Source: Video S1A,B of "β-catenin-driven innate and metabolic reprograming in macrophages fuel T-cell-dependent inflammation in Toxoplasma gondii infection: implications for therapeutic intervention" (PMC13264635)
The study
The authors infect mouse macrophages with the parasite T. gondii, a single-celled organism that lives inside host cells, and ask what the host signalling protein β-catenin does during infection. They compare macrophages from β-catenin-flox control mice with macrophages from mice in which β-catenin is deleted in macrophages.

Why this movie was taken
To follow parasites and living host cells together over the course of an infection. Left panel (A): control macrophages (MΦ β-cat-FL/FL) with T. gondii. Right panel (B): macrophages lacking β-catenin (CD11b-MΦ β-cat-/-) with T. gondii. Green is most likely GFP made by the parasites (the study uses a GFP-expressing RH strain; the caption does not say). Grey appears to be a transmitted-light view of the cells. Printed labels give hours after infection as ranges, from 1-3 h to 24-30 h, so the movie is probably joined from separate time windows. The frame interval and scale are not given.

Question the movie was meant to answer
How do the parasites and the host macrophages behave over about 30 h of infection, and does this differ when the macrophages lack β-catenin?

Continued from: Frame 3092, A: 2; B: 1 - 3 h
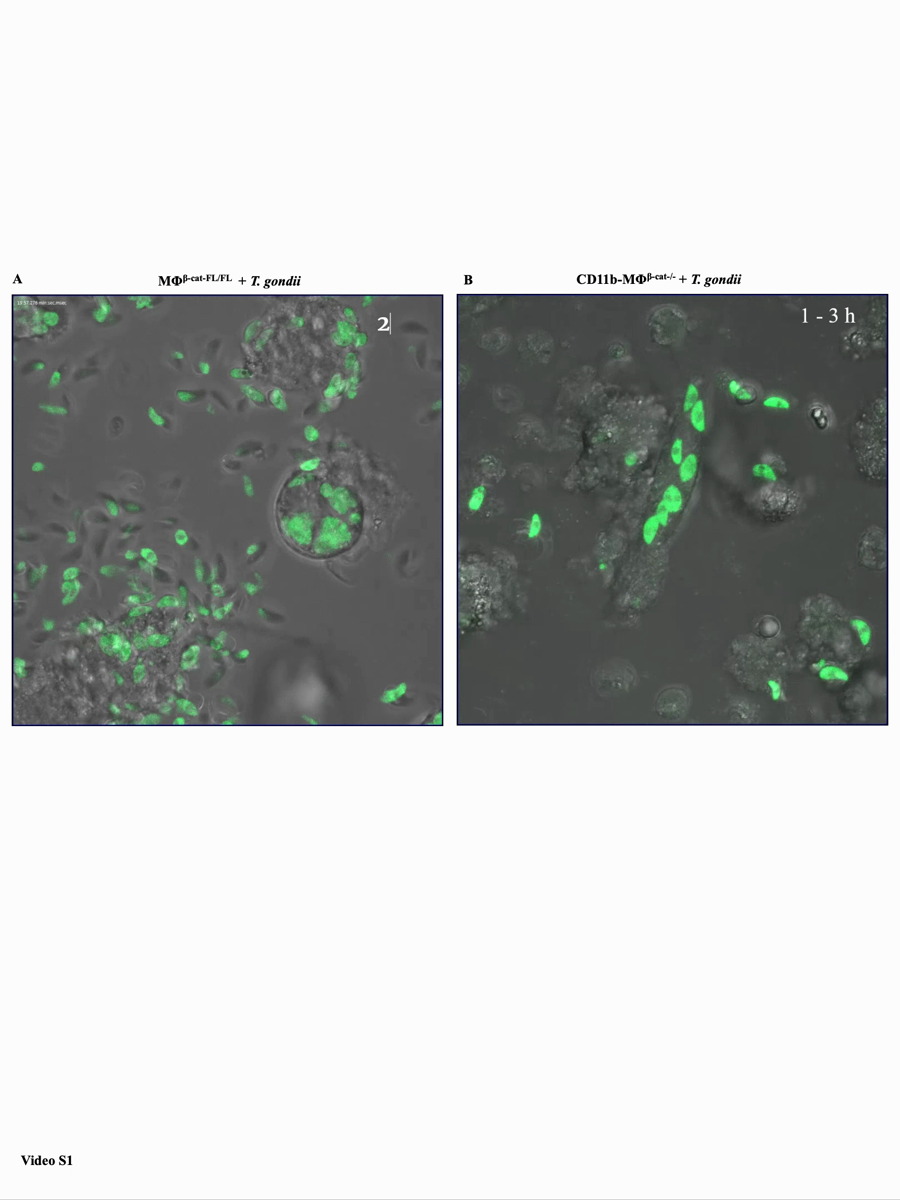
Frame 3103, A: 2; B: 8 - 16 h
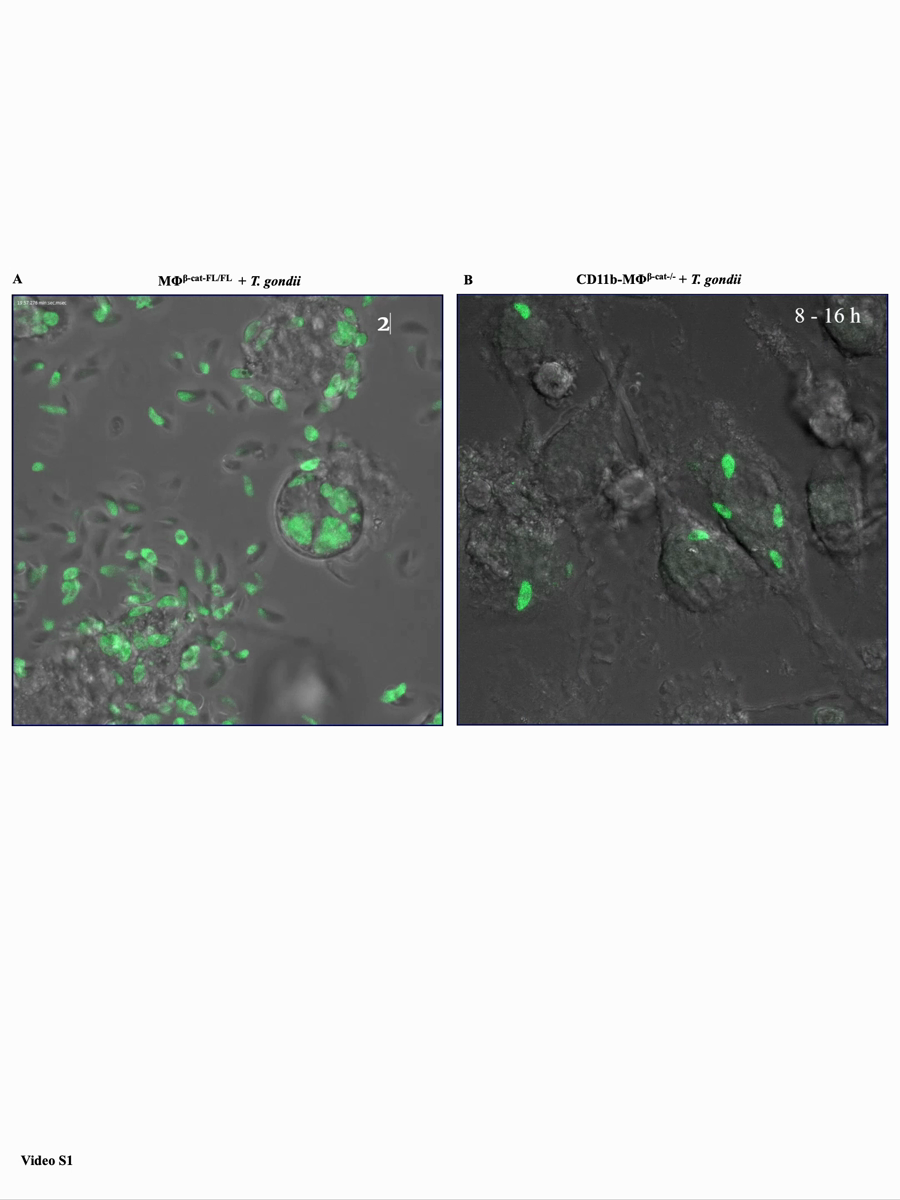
The β-catenin-deficient macrophages now carry a light infection with no obvious parasite multiplication, although the label has moved to 8-16 h. The large central host shows about four separate tachyzoites and the rounded macrophage pressed against it shows one. None forms the packed clusters seen in control cells at 8-12 h. At 6-8 h per cycle, a founder dividing normally should have left at least two progeny side by side in its vacuole by this stage. These singles could therefore be arrested, restricted by the host, recently arrived or still attached outside.

This fits better parasite control without β-catenin, but does not establish it: the field is new, no killing is seen, starting dose may differ, and controls at 12-16 h also included lightly infected cells. Many hosts are well spread with long processes and intact outlines, so they tolerate this load; a few compact, rough bodies may be stressed or dying cells. The control panel remains held.

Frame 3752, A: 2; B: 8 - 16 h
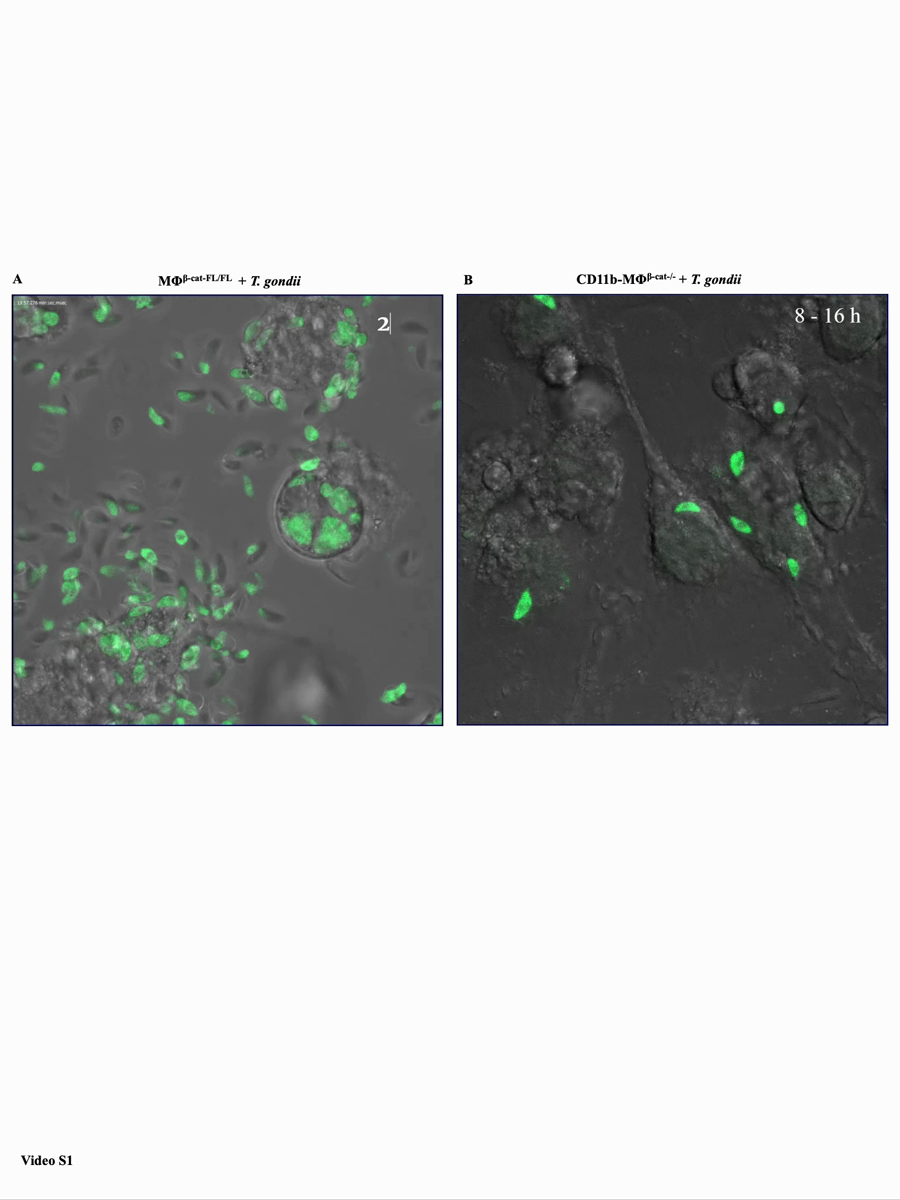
The β-catenin-deficient macrophages keep their parasites single while crawling and reshaping around them. The four tachyzoites in the central host stay separate and hold nearly the same arrangement, shifting only slightly with the cell, as expected of intracellular passengers. None becomes a pair or rosette, which strengthens the case for stalled or restricted growth. However, the elapsed time is unknown and may be shorter than one 6-8 h cycle.

The neighbour described as rounded is better read as teardrop-shaped, with a long process; its parasite now forms a clear arc against a large round body, possibly the nucleus.

A motile macrophage near the top spreads, bends and rounds up, carrying one tachyzoite that turns until it looks like a dot, probably seen end-on rather than damaged. Another small rounded cell moves up beside the process. Faint GFP specks near the lower left parasite could be remnants of a degraded one or host autofluorescence; no parasite is seen breaking down. The control panel remains held.

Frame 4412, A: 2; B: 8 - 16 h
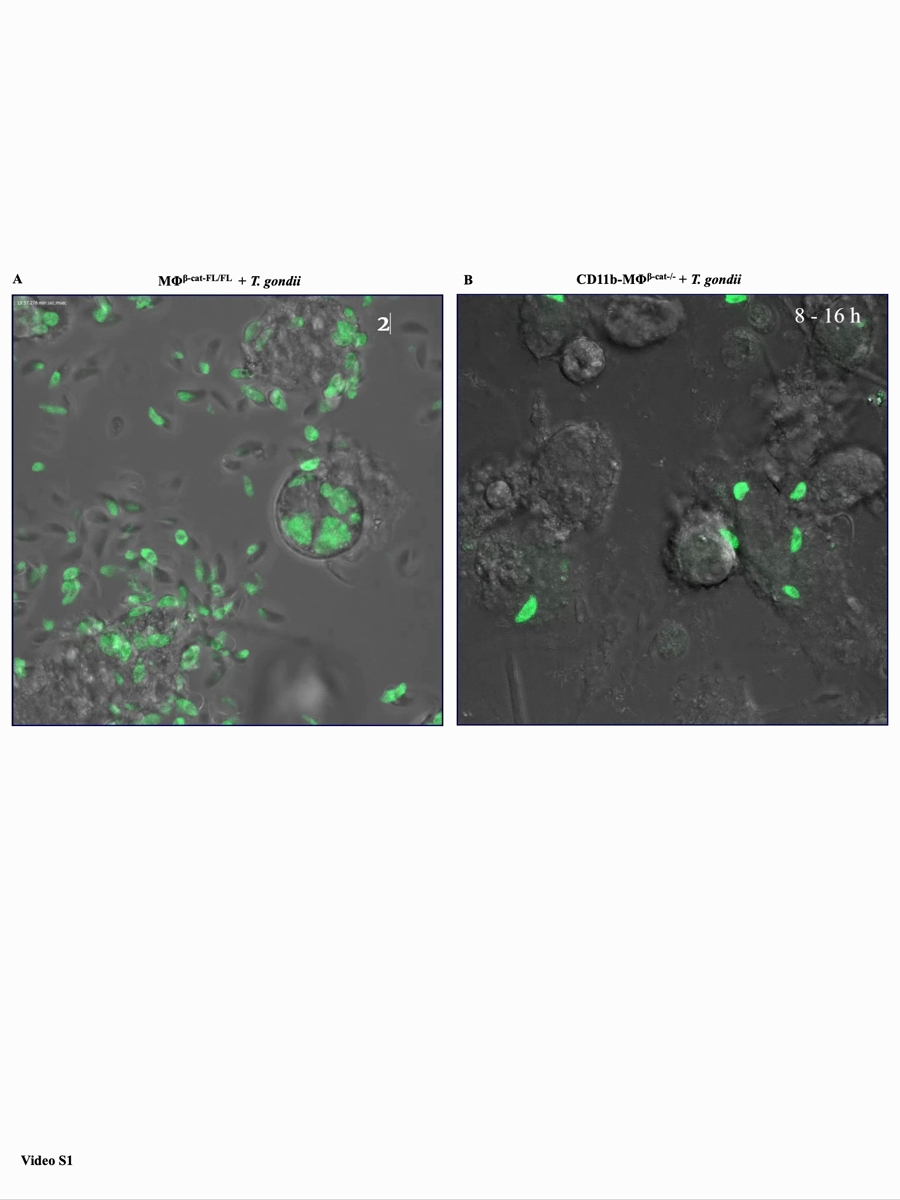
The β-catenin-deficient macrophages keep remodelling, and one host loses its clear parasite signal as it contracts. The teardrop-shaped macrophage shortens its long process, then within one step rounds into a thick cell with a rough margin, probably by actomyosin contraction. Its GFP arc dims to about half its area beforehand, recovers, and then almost vanishes in the same step as the rounding. A signal that comes back and then goes with a change in cell height points to the parasite leaving focus more than to killing with loss of GFP, though killing is not excluded. The rough margin may mark a stressed or dying host.

The central host's four tachyzoites keep their arrangement and remain single, even as the rounded cell comes to lie over the edge of one of them. The upper macrophage becomes ragged and presses smooth folds toward this group; its dot-like parasite shrinks, then reappears as an oval near the central parasites, which supports turning. This fifth body therefore need not be progeny.

Another tachyzoite travels and turns between cells near the top without evident entry. A persistent cluster of GFP specks at the right could be parasite remnants. The control panel remains held.

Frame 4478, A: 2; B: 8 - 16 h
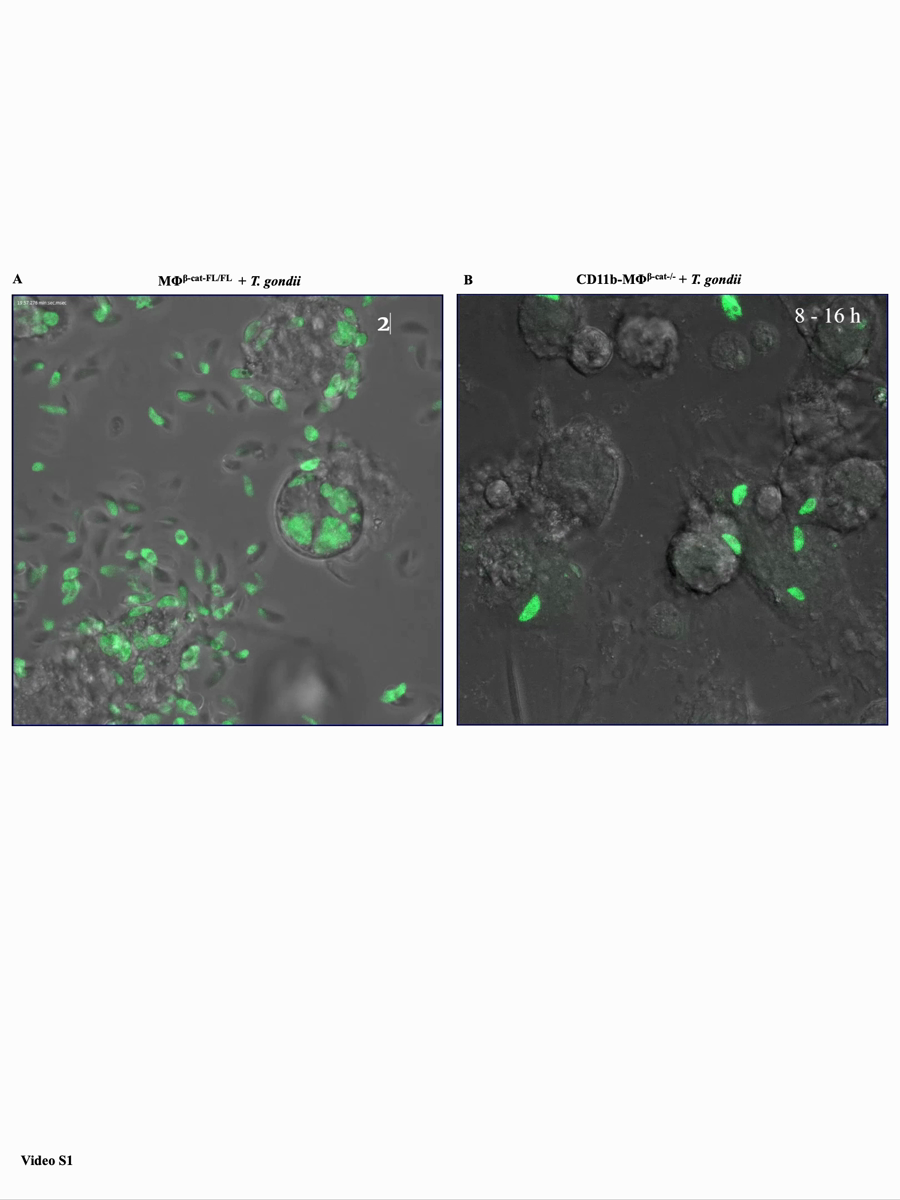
The β-catenin-deficient macrophages stay active around parasites that mostly remain single. The macrophage at the upper right pushes smooth folds over the central group and draws back, probably by actin-driven protrusion and retraction; a small smooth body, perhaps a rounded cell, is left there. During the crossing one tachyzoite shrinks to a dot, then returns as a full oval slightly displaced. Turning or brief covering explains this, so fading GFP need not mean killing.

The rounded host's own GFP arc has not come back. The sharp crescent along its edge is one of the central host's four parasites, which keeps its place while the rounded cell overlaps it. The missing parasite is therefore still unaccounted for: out of focus, lost or killed.

The separate tachyzoites still show no pairs or rosettes. However, a larger GFP body entering at the top has dark gaps and a lobed outline; it could be a small cluster after division, overlapping parasites, or one vacuolated parasite. The control panel remains held.

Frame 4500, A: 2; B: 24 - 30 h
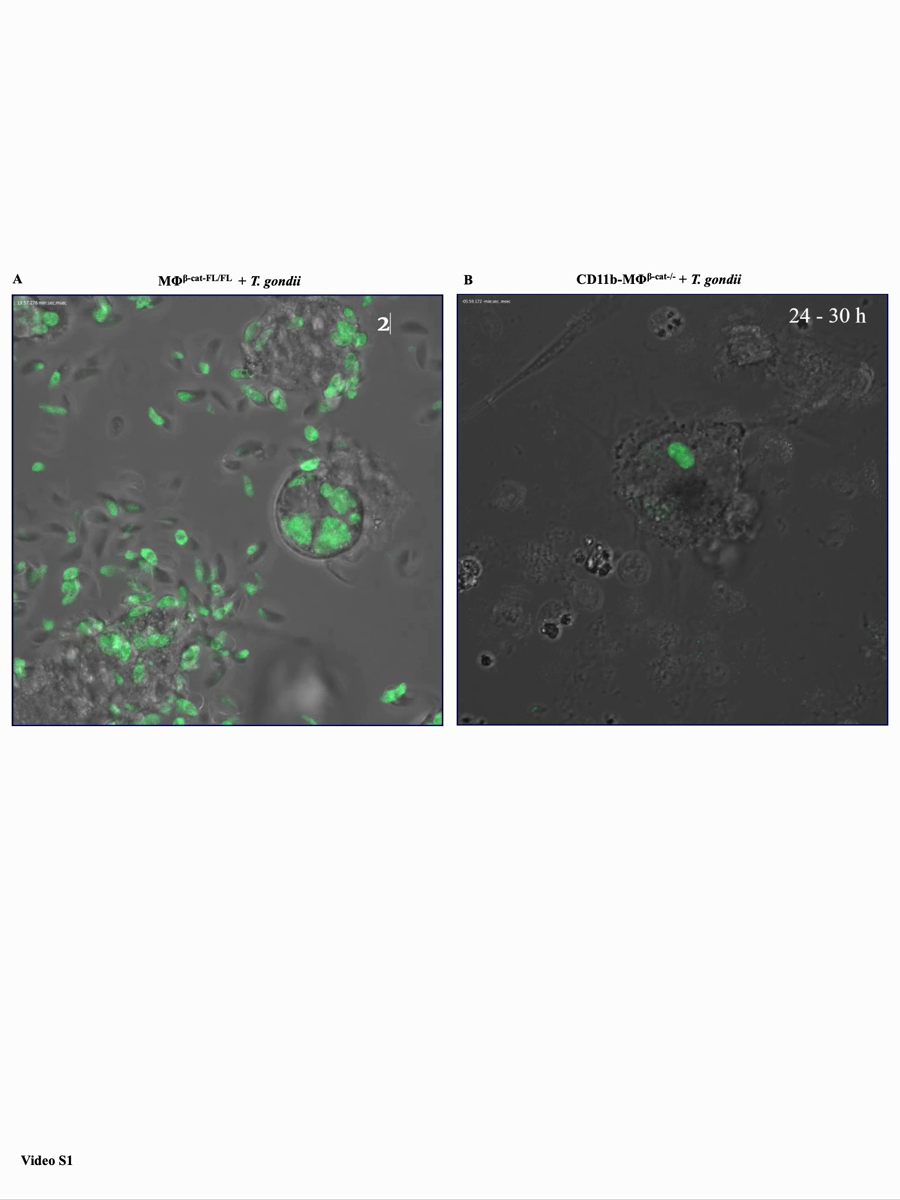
At 24-30 h, a β-catenin-deficient macrophage still contains its infection at a stage when control hosts were bursting. This is a new, sparse field, so its history is unknown. The large central host is spread and granular, with one bean-shaped GFP body inside its outline. The slight waist suggests two daughters or a parasite finishing endodyogeny, but this is far below the yield of a founder dividing every 6-8 h. Dim GFP specks elsewhere in this host could be degraded parasites in lysosomes, or autofluorescence.

No free crescents surround it, so recent lytic release here is unlikely. Dark, blebbed bodies and pale rounded cells nearby may be dying macrophages; early host death would also deny parasites a niche. This fits restricted growth without β-catenin, but one field cannot exclude a lower starting dose.

Before the switch, tachyzoites in the 8-16 h hosts stayed single, and the lobed body at the top became compact, weakening the cluster reading. The control panel remains held.

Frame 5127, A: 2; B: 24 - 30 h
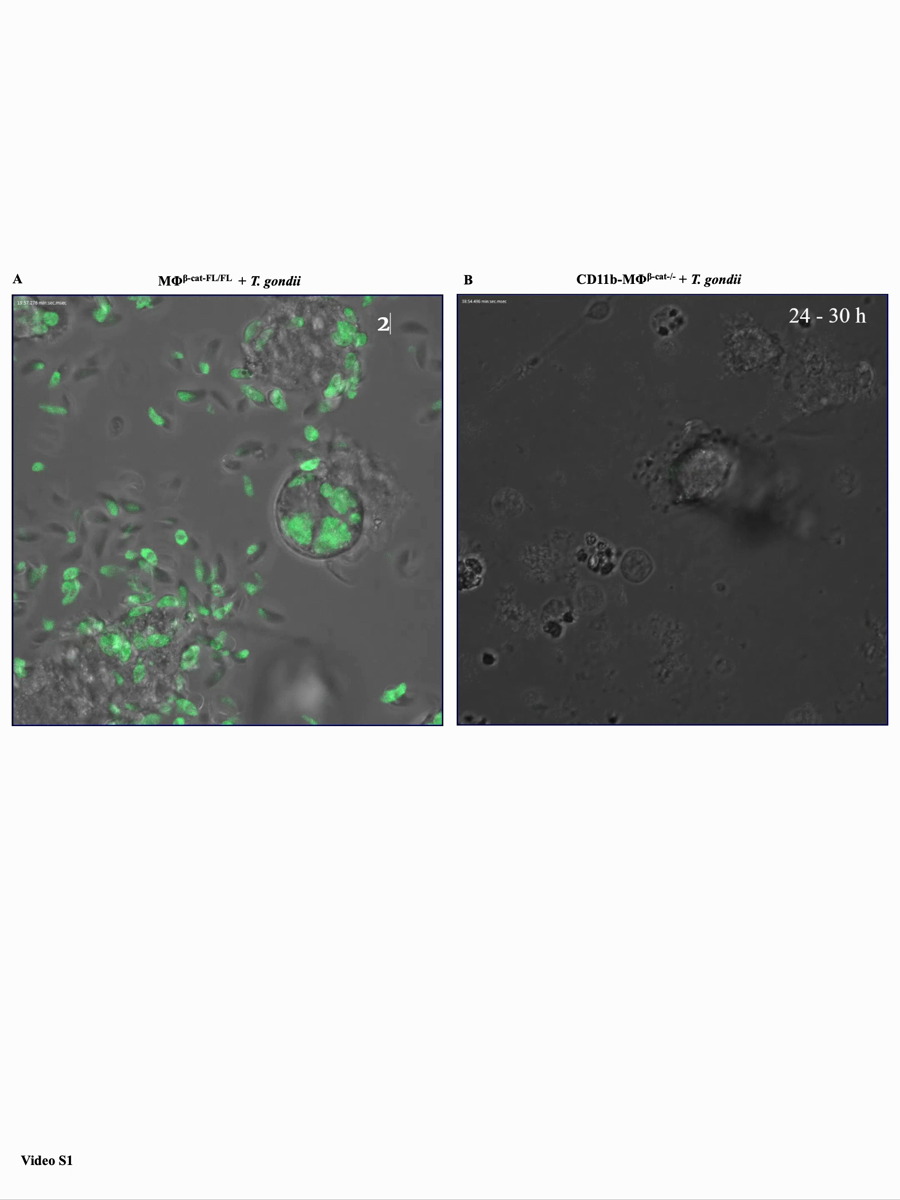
The infected β-catenin-deficient macrophage collapses and loses its parasite signal without visibly releasing tachyzoites. Over about 45 min by the printed clock, the broad host draws in to a compact granular ball, leaving a ragged vesicular fringe on one side and blurred bulges on the other, probably through actomyosin contraction as it detaches or dies. Its bean-shaped GFP body holds steady for the first 15 min while the host is already contracting, becomes irregular, shrinks to half its area over the next 12 min or so, and is gone about 7 min later. It never separates into two clear parasites, which weakens the earlier suggestion of ongoing endodyogeny.

Killing is possible, but the order does not match the best-known route. In IFN-γ-activated mouse cells, IRG proteins rupture the vacuole, the parasite dies 20-40 min later and the host about an hour after that, and virulent strains rarely suffer this (PMC2629126). Here the host contracts first. Rounding may also have lifted the parasite out of focus, since nearby bodies stay sharp while the host thickens.

The thin spindle cell gathers into beads; one slides along its process and disappears, leaving a ragged strand. This could be retraction or degeneration. The control panel remains held.

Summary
Toxoplasma tachyzoites turn macrophages into shelters for growth: they enter, divide by endodyogeny inside vacuoles, then break out and lyse the host. Most time windows show a different field, so the course is assembled from separate cells; only the control field labelled from 16 h runs on into 24-30 h. Where a clock is printed, at 24-30 h, the clips cover tens of minutes, not hours.

In control macrophages, parasites were mostly single at 1-3 h and crowded some hosts at 3-8 h, probably through repeated invasion. Packed clusters filled hosts in the 8-12 h still image, where one or two hosts already looked ragged. Hosts at 12-16 h were more lightly infected, kept crawling and did not lyse. Growth was heavy again in the field labelled from 16 h. At 24-30 h two loaded macrophages broke down abruptly, one within about 2 min, leaving dozens of tachyzoites outside, and one released parasite probably entered a neighbour.

β-catenin-deficient macrophages also associated with parasites at 1-3 h, one holding about seven. At 8-16 h tachyzoites stayed mostly single while hosts reshaped around them. At 24-30 h one host contracted to a granular ball over about 45 min, and its single GFP-positive body faded and disappeared without visible egress. Parasite killing or loss of focus could explain this.

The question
The movie answers this partly. Control macrophages supported multiplication (8-12 h, and from 16 h) and then lytic release (24-30 h). Macrophages lacking β-catenin showed no clear multiplication or egress: compare their single tachyzoites at 8-16 h and nearly GFP-free field at 24-30 h with the control lysis. This fits better parasite restriction without β-catenin. Both genotypes stayed motile and associated with parasites early, so neither loss of motility nor failure to attract parasites explains the contrast. However, each window shows one field, the windows differ between genotypes, starting dose is unmatched, control infection also varied, the 8-16 h clip may be shorter than one division cycle, and killing was never resolved. Cause is therefore not established.

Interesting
1. The β-catenin-deficient host was already contracting before its GFP signal fell, and blebbed bodies lay nearby. Early host death may remove the parasites' niche; in IRG-driven killing elsewhere the parasite dies first (PMC2629126). Confidence is low, because focus could explain the loss. Z-stacks with a death dye, a vacuole marker and IRG/GBP staining would give the order of events.

2. At 24-30 h, a rounded control macrophage kept discrete clusters while heavily loaded neighbours lysed. Egress may depend on parasite load or vacuole age. The paper's companion movie labels a broken-down control host as pyroptotic, so host death may also help free the parasites. The observation is firm, but the cause is uncertain with so few cells. Tracking each vacuole from entry, with a calcium reporter, egress inhibitors and a pyroptosis marker, would separate these.

3. Many crescents around the lysed control hosts had little GFP. They could be dead, leaky, non-expressing, or outside the optical section. I am confident they are there but not why. A parasite surface stain (SAG1) with a viability dye, and replating for invasion, would show whether GFP undercounts live parasites, which matters for any GFP-based comparison of genotypes.

